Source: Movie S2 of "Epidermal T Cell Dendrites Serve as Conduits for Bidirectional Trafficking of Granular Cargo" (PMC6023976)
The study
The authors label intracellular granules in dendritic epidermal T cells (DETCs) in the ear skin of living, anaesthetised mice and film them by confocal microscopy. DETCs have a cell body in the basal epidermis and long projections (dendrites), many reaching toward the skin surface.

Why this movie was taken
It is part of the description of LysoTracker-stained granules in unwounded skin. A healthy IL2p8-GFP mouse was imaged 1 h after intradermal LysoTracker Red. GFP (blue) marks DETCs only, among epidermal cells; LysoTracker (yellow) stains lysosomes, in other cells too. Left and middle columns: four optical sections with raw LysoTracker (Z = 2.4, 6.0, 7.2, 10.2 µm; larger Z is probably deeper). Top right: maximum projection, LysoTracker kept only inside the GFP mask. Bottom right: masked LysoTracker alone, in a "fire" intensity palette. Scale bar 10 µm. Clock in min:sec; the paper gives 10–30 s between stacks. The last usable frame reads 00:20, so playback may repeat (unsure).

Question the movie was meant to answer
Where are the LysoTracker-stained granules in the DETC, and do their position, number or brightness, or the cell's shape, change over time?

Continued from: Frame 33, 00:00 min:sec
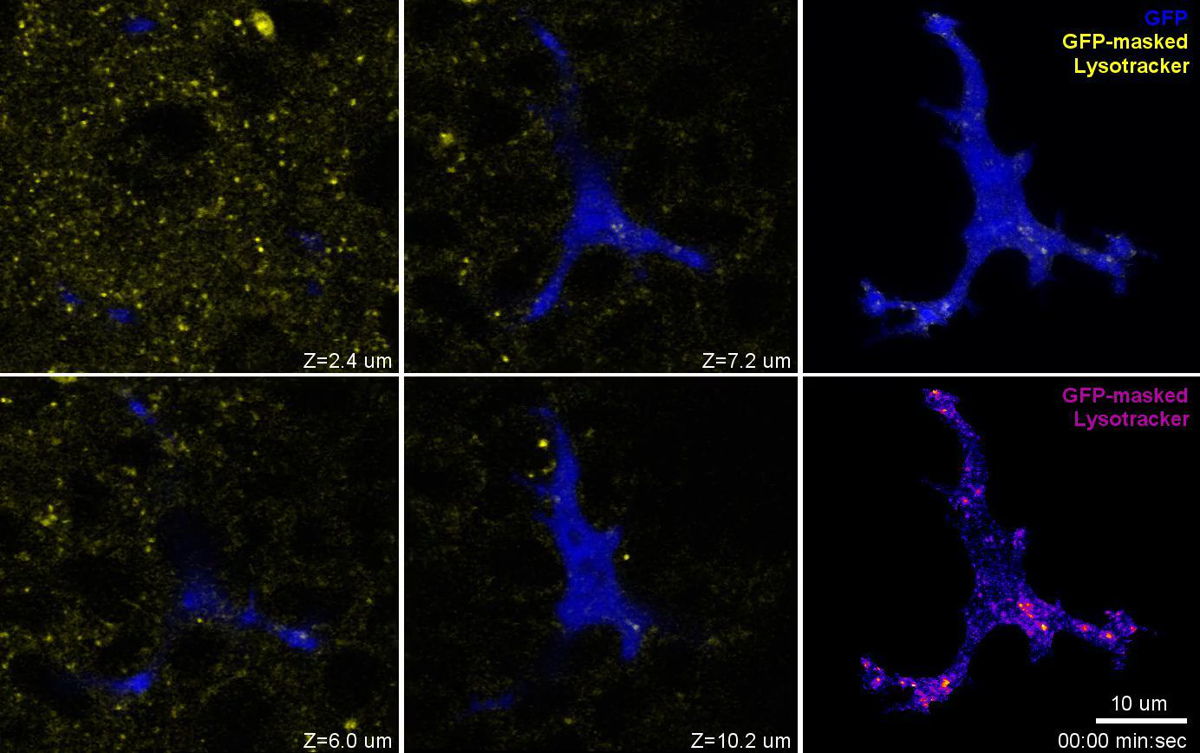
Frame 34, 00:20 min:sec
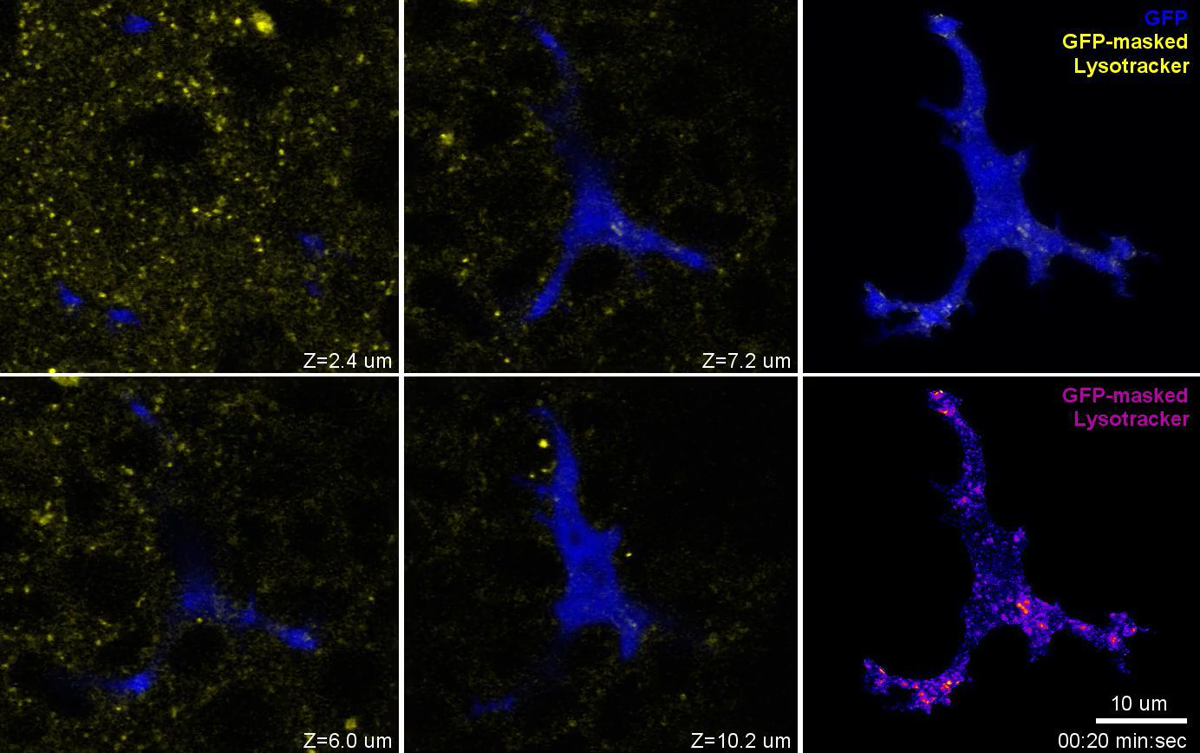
The DETC barely changes over these 20 s, which replay the movie's opening, so they add no later time point. Its body, three main arms and short spur hold their places. Its acidic granules stay in the same regions: the LysoTracker string at the branch base tightens around one bright spot while its outer spots dim, and the lower arm's dominant spot gives way to several. Such changes within one stack interval show how much apparent rearrangement comes from jostling, focus or noise, and they do not indicate release.

The tips of all three arms at 2.4 µm look larger than in the previous stack, including the arm beyond the branch base. They change together, as a small depth shift would make them, which is the pattern that the arm's later loss of apical signal did not follow. That loss was confined to one arm, so it is better read as local retraction.

Overall, this resting cell keeps its bright granules in established dendrites, at the branch base and at one site in the body, while its thin processes remodel and one apical contact is withdrawn, consistent with local retention.

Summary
A DETC surveys the epidermis from a fixed position, with its body among deep keratinocytes and its dendrites rising toward the skin surface. Its LysoTracker-stained compartments, lysosomes and perhaps secretory lysosomes, sit mainly in the established arms. Over about ten minutes the body and three arm shafts persist, and the cell does not round up or migrate.

The periphery is livelier. The arm beyond the branch base loses most of its apical signal by 03:00, and its end shortens by 2–3 µm. The lower arm puts out a process that grows, pulls back, then regrows between 04:00 and 05:00, linking faintly with the stubby branch for about a minute and parting by 06:00. From 06:20 a spur on the long dendrite lengthens by about 5 µm, and a stub on the body's shoulder lengthens from 08:20.

Bright granules mostly shift by a micrometre or two within the same regions. One leaves the branch-base cluster around 01:00, moves about 2 µm into the body and stays near there. Cytoskeletal retention could explain this, while actin probably drives the probing; neither is labelled. Frames after 10:20 replay the movie.

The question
The movie answers much of it. Position is clearest: bright granules concentrate near the dendrite ends and at the branch base, and much of the body holds only faint signal (00:00, 03:20, 07:00, 09:20). Apart from the one short move, they rearrange without sustained transport. Whole-cell brightness does not fall, so neither bleaching nor bulk granule loss is indicated. Number remains unresolved, because spots flicker and 20 s sampling and a depth shift of about a micrometre (06:20–08:40) prevent counting. The mask may also admit keratinocyte lysosomes, as perhaps at the long dendrite's bend. Shape is stable overall, with thin processes and one arm's end remodelling. This is one cell without a release marker, so secretion is untested.

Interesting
First, one apical contact is withdrawn while the other two remain. DETC tips in resting skin are described as stable, with T cell receptors and integrins engaged at keratinocyte junctions (PMC7403176), so single contacts may turn over within minutes. I am fairly confident of the retraction, because the other tips do not shrink with it, less of its meaning. Longer imaging with labelled junctions and T cell receptors could test whether signalling ends first.

Second, thin processes grow without bright granules, yet weak LysoTracker puncta appear along them, and one spot reaches the spur's tip at 08:00. In a companion movie of another cell, granules clearly enter new dendrites within minutes, so probing and granule supply may be linked with a delay. I am only moderately confident, because signal in thin processes is weak. A lysosomal membrane marker and 1–2 s imaging could test it.

Third, the granule that leaves the branch base moves and then holds near its new place for over eight minutes, perhaps captured near a centrosome or microtubule hub. This is a guess. Centrosome labelling, with local microtubule disruption during granule tracking, would show whether its retention depends on microtubules.

